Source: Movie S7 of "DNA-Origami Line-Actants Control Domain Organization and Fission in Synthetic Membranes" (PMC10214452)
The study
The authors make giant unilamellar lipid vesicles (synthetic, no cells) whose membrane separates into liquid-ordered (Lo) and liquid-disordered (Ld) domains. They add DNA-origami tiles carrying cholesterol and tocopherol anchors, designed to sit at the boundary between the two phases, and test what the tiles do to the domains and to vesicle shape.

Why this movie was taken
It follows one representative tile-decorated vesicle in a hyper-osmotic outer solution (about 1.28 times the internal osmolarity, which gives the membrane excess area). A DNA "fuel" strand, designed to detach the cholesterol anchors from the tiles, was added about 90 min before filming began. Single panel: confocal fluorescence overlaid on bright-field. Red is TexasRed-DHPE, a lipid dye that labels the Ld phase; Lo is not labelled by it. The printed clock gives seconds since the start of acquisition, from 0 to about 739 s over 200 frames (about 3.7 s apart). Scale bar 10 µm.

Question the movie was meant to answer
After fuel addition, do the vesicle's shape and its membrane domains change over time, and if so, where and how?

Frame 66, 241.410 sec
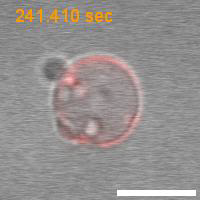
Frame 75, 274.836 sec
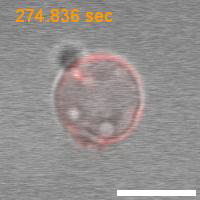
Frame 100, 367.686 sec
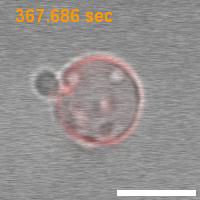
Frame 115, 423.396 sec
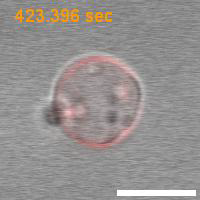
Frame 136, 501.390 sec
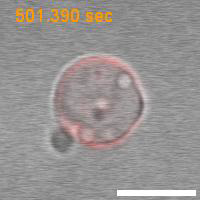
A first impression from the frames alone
The bud may already be cut off, or held only by a thin tether, rather than joined by an open neck. Seen: dyed Ld rim often runs continuously under the bud. Around 200-211 s the bud is a pale, nearly complete sphere whose centre looks slightly farther from the parent than the two radii added together. Later it stands clear again (about 357-368 s and 654-698 s), yet never leaves. Inference: a sub-resolution tether, an open microscopic neck, or a finished scission followed by adhesion would look alike. The notes treat attachment as an unfinished neck, but attachment does not prove continuity. This matters because it decides whether the fuel-treated vesicle divides or stalls.

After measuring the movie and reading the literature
Bud never leaves its parent; cutting stays unproven
In one artificial vesicle a bud becomes a nearly separate ball but stays at the parent for at least nine more minutes, moving together with one bright lipid spot at its base, so the movie fits a very thin remaining link yet cannot show whether the two were cut apart.

The test that would decide this, bleaching an Lo or lumen dye in the bud or pulling on it, cannot be run on the movie. What follows concerns one bud on one vesicle.

A liquid-ordered bulge becomes a small sphere on the parent, which the paper calls fission. The first reader asked whether it was cut, tethered or still open. The excess distance is rarer than described. It exceeds 2 px in 11 of 134 measurable frames after frame 50; at 197-219 s it does so in 6 of 6, but at 654-698 s no gap appears in 0 of 12. The early excess is about 5 px, 0.6 um, by local edges and disappears with halo peaks; no empty space is seen. The Lo gap in the dyed rim fills from 0.41 of median brightness to about 1 or more on average, with dimmer points remaining. The bud stays to the last frame.

The pixels add a clue. A bright Ld patch starts about 22 degrees from the bulge centre, converges on the bud, and is within 20 degrees of it in 150 of 151 frames from frame 50 on. Their 11-second movements correlate at 0.91, null at most 0.27. Does the whole vesicle simply turn? Partly: 3 of 12 other tracked features moved with the bud above chance. None kept a fixed place, however: their offset varied by 17-56 degrees, the patch's by under 6. The natural inference, untested, is that the patch sat on the domain boundary and ended at the neck. A sticky patch holding a severed daughter would look alike.

In S6, the only other experimental movie, the offspring also remains at the parent, 97-155 s, with a broad contact. Against a general rule, stills in Fig 6e and S17 include a small vesicle clear of its neighbour.

The paper infers fission from the lost dark domain and regained spheres. Its figures show the persistent contact; I found no continuity test or discussion of a residual neck. The nearest paper, PMC8252472, accepts scission when daughters diffuse apart; PMC7021675 uses absent lipid exchange; theory expects stable closed necks at low line tension (PMC10784401).

Verdict: closed neck or short tether about 55%, scission with retention about 30%, open neck about 10%. The doubt is fair, but this is one new case of a familiar ambiguity, and neither fuel nor tiles can be named as its cause.

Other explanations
(a) Scission complete, daughter retained by adhesion or a lipid strand, about 0.30. For: S6 contact looks broad and flat; Ld tubules protrude nearby; if the patch itself is sticky the co-motion is the same; Fig 6e and S17 each include a small vesicle visibly clear of its larger neighbour, so separation may occur in the sample. Against: lasting pairing with one patch.
(b) Open neck up to micron size, about 0.10. For: no halo between the bodies at frames 54-60; the rim minimum falls below median. Against: red crosses the base on average; round bud; bright line between the bodies at frames 176-182.
(c) Unrelated neighbour or debris, or other, about 0.05. Against: it rises from the Lo gap from frame 1.
(d) Optical origin of the 0.6 um gap: cannot be excluded. The halo-peak measure removes it, and the bud pales (defocus) at frames 56-57.

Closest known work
Nearest, PMC8252472 (opened, passages): osmotic division of phase-separated GUVs; two vesicles on a tight neck 'can readily be observed', and daughters diffusing apart are the proof of scission. Same lipid logic; here the bud stays. Left as new: only this one documented bud in the line-actant system that stays with a co-moving Ld patch.
PMC7021675 (opened, passages): closed necks versus fission, with no residual connection shown by absent lipid diffusion; protein-driven.
PMC10784401 (opened, passages): theory of two-domain spheres on closed necks and cleavage forces.
PMC12511405 (not opened; abstract opening): DNA origami shells, budding and spontaneous neck scission.
Searches 23-25, 29, 30, 35 showed no paper re-examining this event; coverage limited to open PubMed Central titles and abstracts.

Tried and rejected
Disc template pinned at its largest radius; refitted. Gap to the local red peak rejected: the patch pulls the peak inward, inflating it to about 11 px. Rim cross-correlation for rotation: 0.15, dominated by a static pattern; corrected version -0.10 and 0.29, weak; replaced by landmark tracking with a positive control, in which 3 of 12 tracks went against a non-rotating vesicle. Patch-bud radial correlation 0.61 raw but only 0.31 high-pass and sector-restricted. Bud-to-patch distance changes from 14-15 px to 5.5-7 px beyond the bud radius, so the link is not of constant projected length. Script failure in a check, rerun in 21. Automatic S6 daughter fit jumped on refocus; only pictures used. Bud fits before frame 30 are poor.

